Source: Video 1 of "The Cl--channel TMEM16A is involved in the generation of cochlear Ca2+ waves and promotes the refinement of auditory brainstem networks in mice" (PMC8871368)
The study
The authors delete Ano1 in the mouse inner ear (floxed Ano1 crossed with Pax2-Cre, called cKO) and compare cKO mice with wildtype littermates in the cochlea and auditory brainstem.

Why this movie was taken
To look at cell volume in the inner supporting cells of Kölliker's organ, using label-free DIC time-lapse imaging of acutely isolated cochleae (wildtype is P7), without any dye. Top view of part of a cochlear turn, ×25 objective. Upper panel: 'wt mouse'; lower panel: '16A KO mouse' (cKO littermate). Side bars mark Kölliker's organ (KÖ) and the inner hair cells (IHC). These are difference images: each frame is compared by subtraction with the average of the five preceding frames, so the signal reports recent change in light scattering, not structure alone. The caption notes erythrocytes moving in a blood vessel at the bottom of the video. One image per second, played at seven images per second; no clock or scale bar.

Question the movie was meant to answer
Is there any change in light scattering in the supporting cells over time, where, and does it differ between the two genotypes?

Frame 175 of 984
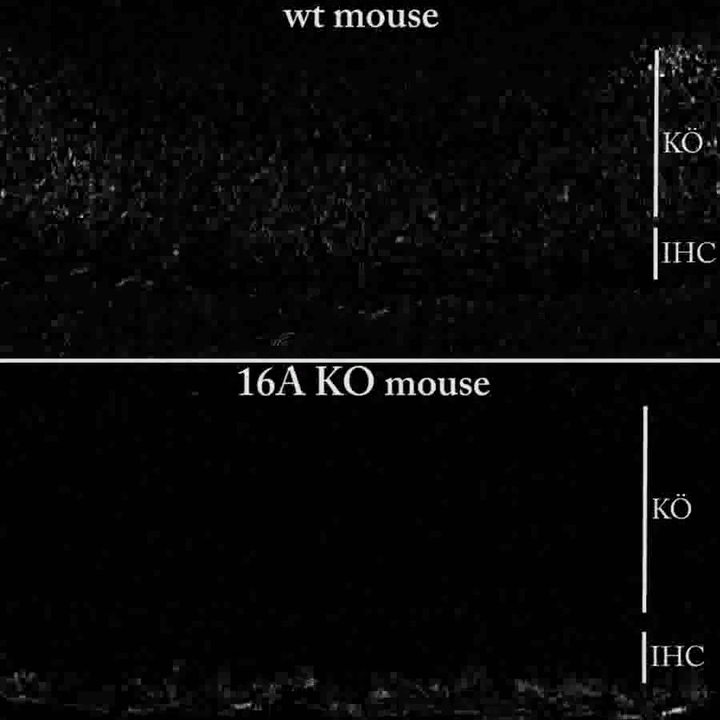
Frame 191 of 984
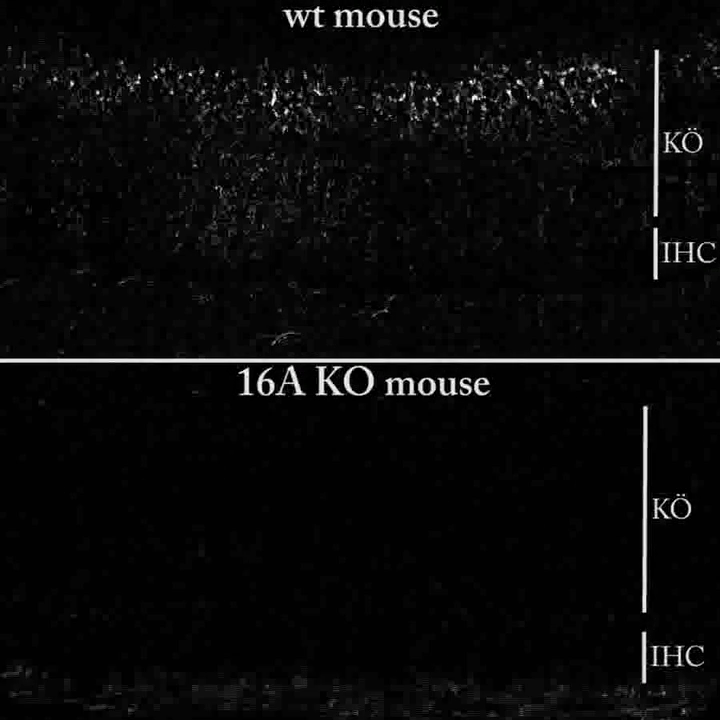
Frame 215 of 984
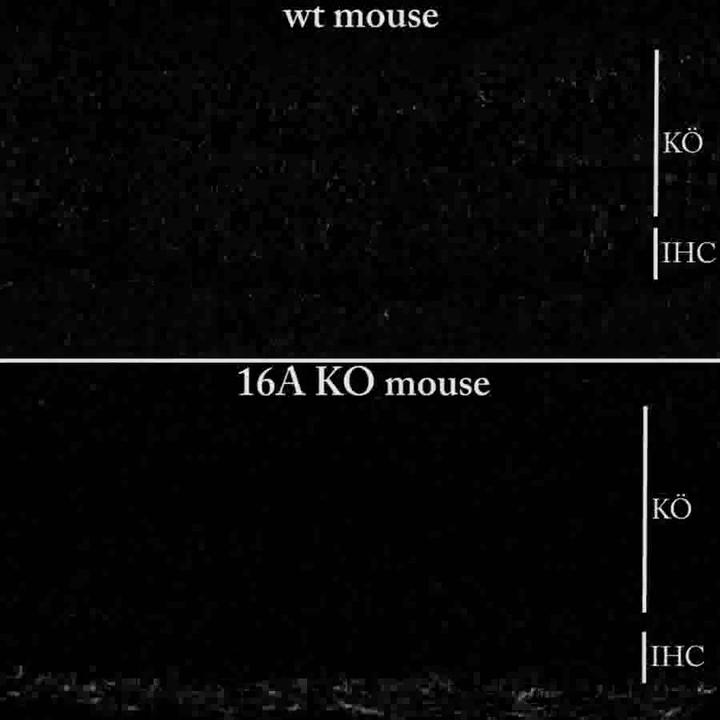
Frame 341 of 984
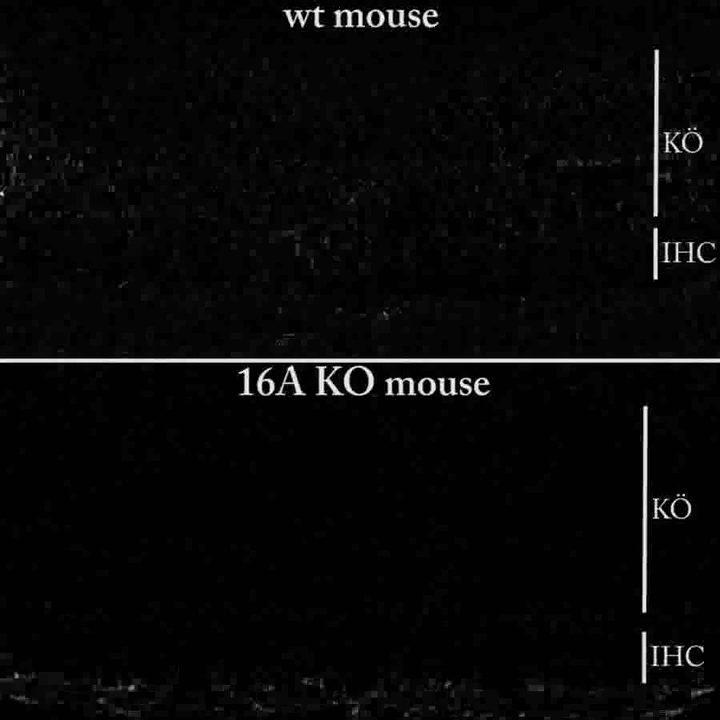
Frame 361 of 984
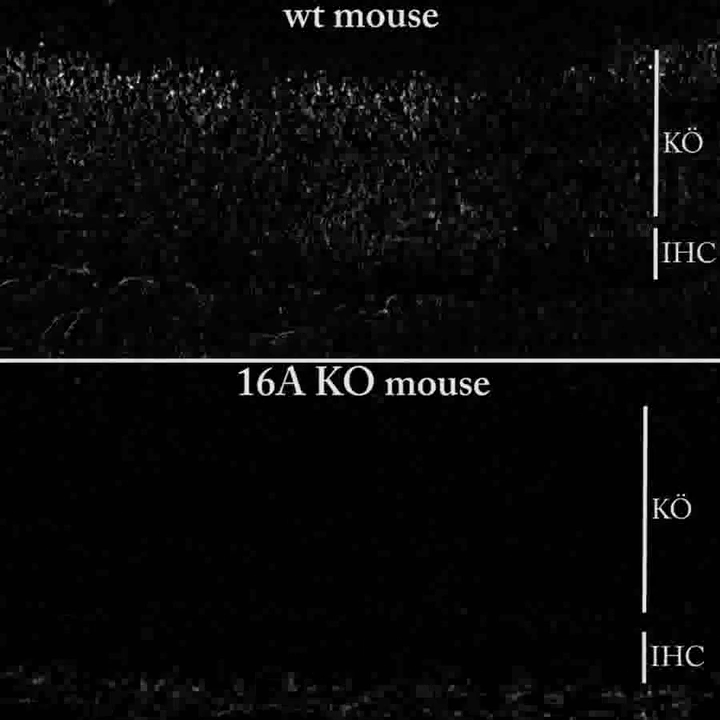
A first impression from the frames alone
Two events about 84 seconds apart appear to replay the same spatial sequence. Seen: at 169-175 an inner group at one end is active together with a far-margin group at the opposite end. By 191-197 there is a margin band plus a mid-turn group reaching toward the IHCs. At 589 the same two distant groups are active together, followed by margin foci at 617-621 and, at 645, a margin band plus a mid-turn group. The intermediate stages differ in detail. Inference: repeated routes could reflect fixed ATP-release sites and coupling paths, which would give neighbouring IHCs a repeated order of excitation. Two similar cases among about ten episodes may be chance.

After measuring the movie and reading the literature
Apparent replay of supporting-cell activity not beyond chance
Two bursts of cell shrinkage in a young mouse cochlea begin in similar places about 84 seconds apart, but they then unfold differently, and among ten bursts their overall likeness is no greater than chance would give.

The tests that limit this verdict come first. Before correction, the pair of events is the second most alike of 45 (p = 0.07), and its beginnings are third (p = 0.048). A loose replay, displaced by 40 pixels, could escape the test. The data are one movie of one wildtype cochlea with ten episodes, and no second light-scattering movie exists.

Before hearing begins, supporting cells of Kölliker's organ release ATP, lose chloride through TMEM16A and shrink, and the shrinkage shows as flashes here. Fixed routes would excite neighbouring inner hair cells in a repeated order. The first reader thought two wildtype events, 84 seconds apart, followed such a route.

The stages are there. At 161-181 and 575-591 a left inner group and a right far-margin group are active together; later a bright band runs along the margin, and an inner group lies in mid-turn. The beginnings and the margin bands do look alike (correlations 0.5-0.7). Near-complete bands occur in 3 of 10 episodes.

The sequence differs. The band comes after about six seconds in one event and twelve in the other. The second event has an extra right-hand inner group, scattered margin foci and a long leftward wave. The matched mid-turn groups lie at 243-326 and 386-424 pixels. Onset order along the margin is uncorrelated, and along the inner cells ranks 14th of 44.

Correcting for 45 pairs, the whole sequence gives p = 0.57 and the beginnings p = 0.49; average similarity is at chance in both. With a fixed clock the pair is 19th. With shifted episode limits its rank runs from 1 to 5. A faithful planted replay at 40% weight would have passed, scoring 0.48 against 0.32 here.

In the calcium movie 3 of 7 waves start at one place, and similarity stays above chance after equalising brightness, but the seven origins overall are not clustered (p = 0.77). Preferred starting sites therefore remain possible; this DIC pair does not show them. Release sites, coupling paths and hair-cell firing were not tested.

The passages and Figure 1 of the paper give travelling waves, area and frequency, with no sequence comparison. A review describes random locations, and a rat study describes hotspots that trigger bursts of calcium waves. I conclude that this replay, 1 pair of 45, is not distinguishable from chance.

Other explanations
1. Preferred starting sites with variable spread (about 18%). For: shared beginnings of A and B, p = 0.048 before correction; in Video 2, 3 of 7 waves share an origin and similarity survives brightness equalisation. Against: beginnings p = 0.49 after correction and mean at null in DIC; overall clustering of Ca2+ origins p = 0.77; Video 2 is one movie of a different kind.
2. Stereotyped route or replay (about 3%). For: 2nd of 45, up to 1st in 13% of jittered runs. Against: 19th of 45 with a fixed clock, corrected p = 0.57, margin order -0.07.
3. Tissue pull contributes to the margin band (about 1% as the full cause). For: hair-cell-row outlines brighten with it in A and 351-365 (+1.3 to 2.1 vs quiet SD 0.06). Against: B has the strongest band (18.4) with only +0.8 there; correlation 0.36. Not separable in difference images.
4. Duplicated or looped footage: excluded, the events differ image by image.
5. Echo from the five-frame average lengthens stages by about 5 s but cannot create a repeat 84 s later (inference).

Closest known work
Nearest: PMC4156998 (opened, review): optical changes "could be observed at random locations within the length of Kölliker's organ", 0.034 Hz. Same signal and agrees with the null; it does not compare sequences. Nothing positive is left as new; only the negative sequence test is added.
PMC8871368 (opened, source): same movie, wave-like volume changes, no sequence analysis found.
PMC13402436 (opened): rat Ca2+ waves; hotspot waves trigger a fast stripe beside the IHCs and then several waves. Same: coordinated multi-focal onset. Different: Ca2+, stripe near IHCs rather than the far margin, no replay in the passages read.
PMC7015667 (opened): crenation outlines and frequency, P2RY1 pathway; no sequence comparison found.
PMC11695946 (opened): in vivo waves and coordinated IHC activity; no repeated route found.
PMC13237392 (opened, review): what initiates ATP release is an open question.
All were read by keyword, not in full.

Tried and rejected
Fixed-clock correlation (19th of 45) and splitting B into early and late halves (best early match A, 0.20; late half -0.05). Component-based origin finding in DIC merged whole episodes and was not used. My first noise-free planted control (0.70 at half weight) was too optimistic and is replaced by a check. My earlier statements that the margin band is generic and that dye brightness may explain the Ca2+ similarity are withdrawn: 3 of 10 episodes, and the similarity survives equalisation. First roughly 45 frames left out; the strip under the labels excluded from sequence scores. Episode limits were set by hand and then jittered.

